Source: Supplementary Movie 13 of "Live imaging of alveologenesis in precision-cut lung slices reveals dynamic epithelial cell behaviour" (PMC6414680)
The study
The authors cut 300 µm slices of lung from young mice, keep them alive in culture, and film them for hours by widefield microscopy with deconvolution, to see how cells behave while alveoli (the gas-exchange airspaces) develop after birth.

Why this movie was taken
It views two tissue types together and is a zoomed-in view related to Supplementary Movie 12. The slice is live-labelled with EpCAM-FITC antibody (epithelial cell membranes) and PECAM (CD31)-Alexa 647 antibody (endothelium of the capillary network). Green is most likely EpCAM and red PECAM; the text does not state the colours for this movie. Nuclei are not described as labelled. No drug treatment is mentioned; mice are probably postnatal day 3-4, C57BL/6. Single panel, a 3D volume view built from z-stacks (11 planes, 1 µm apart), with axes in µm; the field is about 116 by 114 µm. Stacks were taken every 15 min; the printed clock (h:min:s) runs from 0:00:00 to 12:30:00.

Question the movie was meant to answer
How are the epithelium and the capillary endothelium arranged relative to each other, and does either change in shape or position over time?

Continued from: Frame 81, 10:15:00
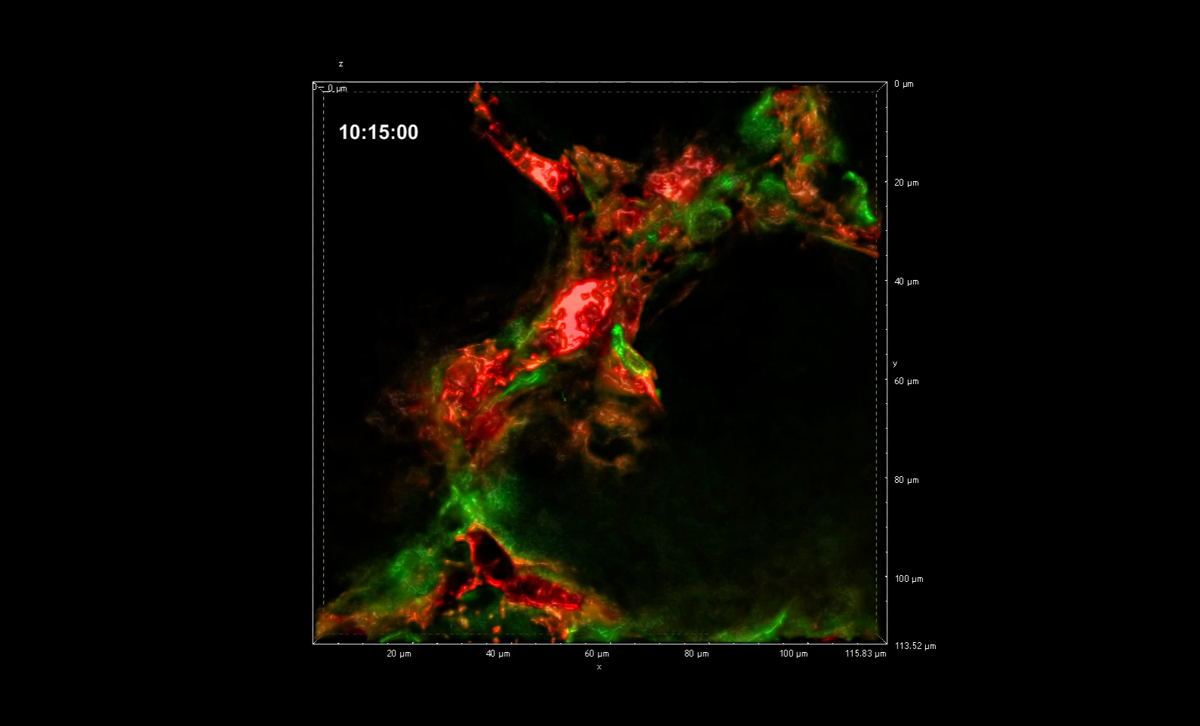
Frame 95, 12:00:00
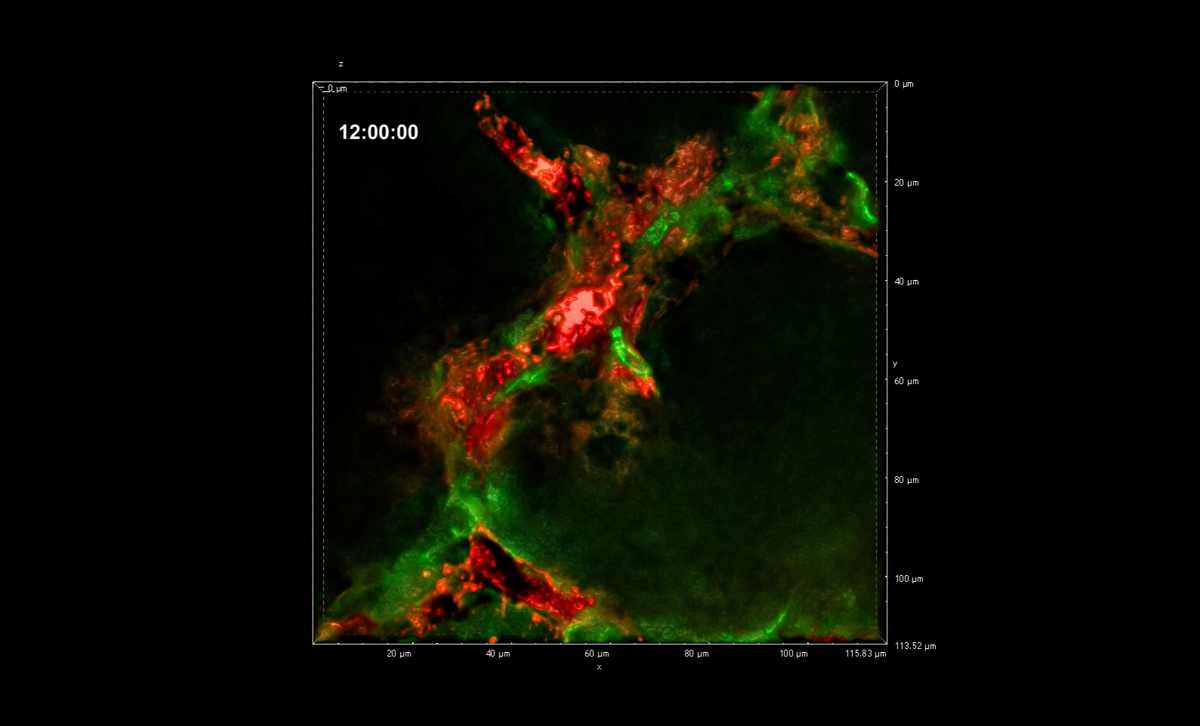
The central endothelium rejoins the upper septum, then largely loses that link. Short PECAM-positive prongs rise from the plaque at 10:30, and by 10:45-11:00 a nearly continuous arm about 12 µm long reaches a patch above that had already brightened. It then thins, and by 12:00 is a beaded thread. PECAM strands crossed this gap in the first hours too, and the arm appeared fast from both ends, so it was probably an existing capillary segment passing through the imaged depth, though a cell process extending and retracting is possible. The strand toward the lower patch also breaks into beads, so that bridge did not last.

By 12:00, PECAM is granular in the strand of the upper side wall, which began to break up from about 10:00, and around the lower hollow, which now runs on into its arm. Antibody clustering or uptake, or endothelial blebbing under culture stress, could cause this; the EpCAM-channel haze also reaches its strongest and blurs fine detail.

The spur's narrow epithelial profile keeps its place and paired membranes, and the band left by the rounded cell also persists. The dual-marker ring below the spur dims, giving no support for a growing ridge.

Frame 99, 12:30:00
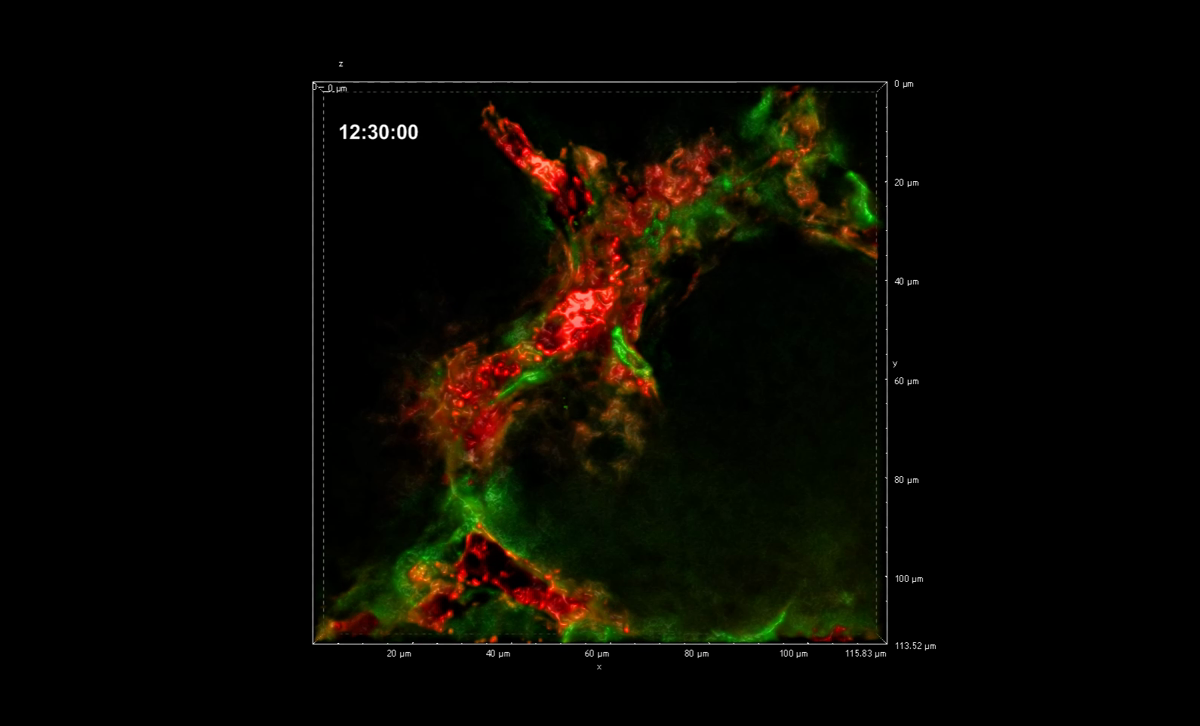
The endothelium ends the movie still changing shape within a septum that has kept its plan. In the endothelial patch below the central one, a looped PECAM profile seen at 12:00 breaks into puncta by 12:15, and the central plaque loses its even brightness to folds and dark gaps. This extends the granularity seen at 12:00, so antibody clustering or uptake, or late culture stress, becomes likelier than normal remodelling. The lower hollow clears of its PECAM patch at 12:15, then is partly crossed by PECAM-positive walls at 12:30, probably different levels of one capillary.

The spur's narrow epithelial profile keeps its place and paired membranes, and the EpCAM band left by the rounded cell still lies along the septum. At the lower junction, a rounded EpCAM outline gives way to a thin seam, perhaps two cells' shared border. The dual-marker ring keeps its dark centre to the end, so its earlier dimming was not real loss.

Over 12.5 hours, then, the surviving epithelial outlines stay anchored while the interlocked endothelium changes more from one time to the next. But rounded epithelial cells also come and go from view, so depth shifts inflate the changes in both tissues.

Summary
The septum brings an EpCAM-positive epithelium on the air side against a PECAM-positive capillary network. At 0:00, rounded epithelial cells about 9-11 µm across, probably type II, sit in gaps and at the margins of an endothelial mesh. The septal plan lasts throughout, but cells change shape within it. From 1:45 to 3:45 the rounded epithelial cell beside the central endothelium becomes angular and gains a basal extension. Its filled face then disappears, and from 5:15 to the end mainly a band remains on its airspace side. A separate, thin epithelial profile on a spur facing the large airspace shows two parallel membranes from about 3:45 onward. The central endothelial patch stays near its place while repeatedly reshaping: a rimmed hollow at 6:00, a bridge to the next patch at 8:15-8:45, a plaque at 9:00-10:15, and an upward arm at 10:45-11:00. A hollow capillary-like profile dominates the lower junction by 10:15. Late on, PECAM is more granular. No cell visibly divides or migrates along the septum, and depth shifts probably explain some changes.

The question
Partly. The movie answers the arrangement question fairly well: at 0:00 and 3:45 epithelial cells sit in and along the endothelial mesh, and at 12:30 thin epithelial profiles still lie against it. Both tissues change shape. The PECAM pattern changes faster: frames 15 minutes apart correlate at 0.86 for PECAM against 0.94 for EpCAM, and frames 4 hours apart at 0.41 against 0.54, though PECAM's finer texture exaggerates this. Endothelial changes are often reversible (5:15-6:30, 8:15-9:00, 10:30-12:00), while the rounded epithelial cell gives way to a band between 3:45 and 6:30. Positions change little: the central endothelium and the spur's epithelial profile stay within about 3-5 µm, and slow drift of the whole tissue, roughly 2 µm, is part of that. In other slices, genetically labelled endothelial cells rearrange while the network stays connected (PMC11949025), so real remodelling is plausible. It remains uncertain here because a 10 µm stack cannot follow whole cells, and tissue tilting through it could mimic flattening, retraction or new connections. Haze in the EpCAM channel from about 5:30 also hides weak outlines.

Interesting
1. The PECAM strand in the upper side wall is about 1 µm thin along most of its length at 0:00, several times broader by 6:45, and has a dark-centred end at 10:15. A capillary may be widening, or a flat vessel may be turning into view. Confidence in widening is low; deeper stacks and a perfused luminal dye would test it.

2. PECAM becomes more punctate, gradually and most visibly after 10:00: puncta per PECAM-positive area rise by roughly two thirds over the movie, and by about a fifth in the wider view of the slice, while EpCAM shows no matching late rise. This could reflect antibody-driven clustering or uptake, or endothelial stress. Granularity is clear, but its cause is not. A genetic endothelial membrane reporter without antibody, surface-antibody quenching and a caspase dye would separate these.

3. A rounded epithelial cell is replaced by a thin band where its basal extension lay. It could be flattening, perhaps toward a type I shape, or leaving the imaged depth. Confidence in flattening is low. Sparse lineage labelling of type II cells, whole-cell volumes, and endpoint staining for type I and type II markers would decide.

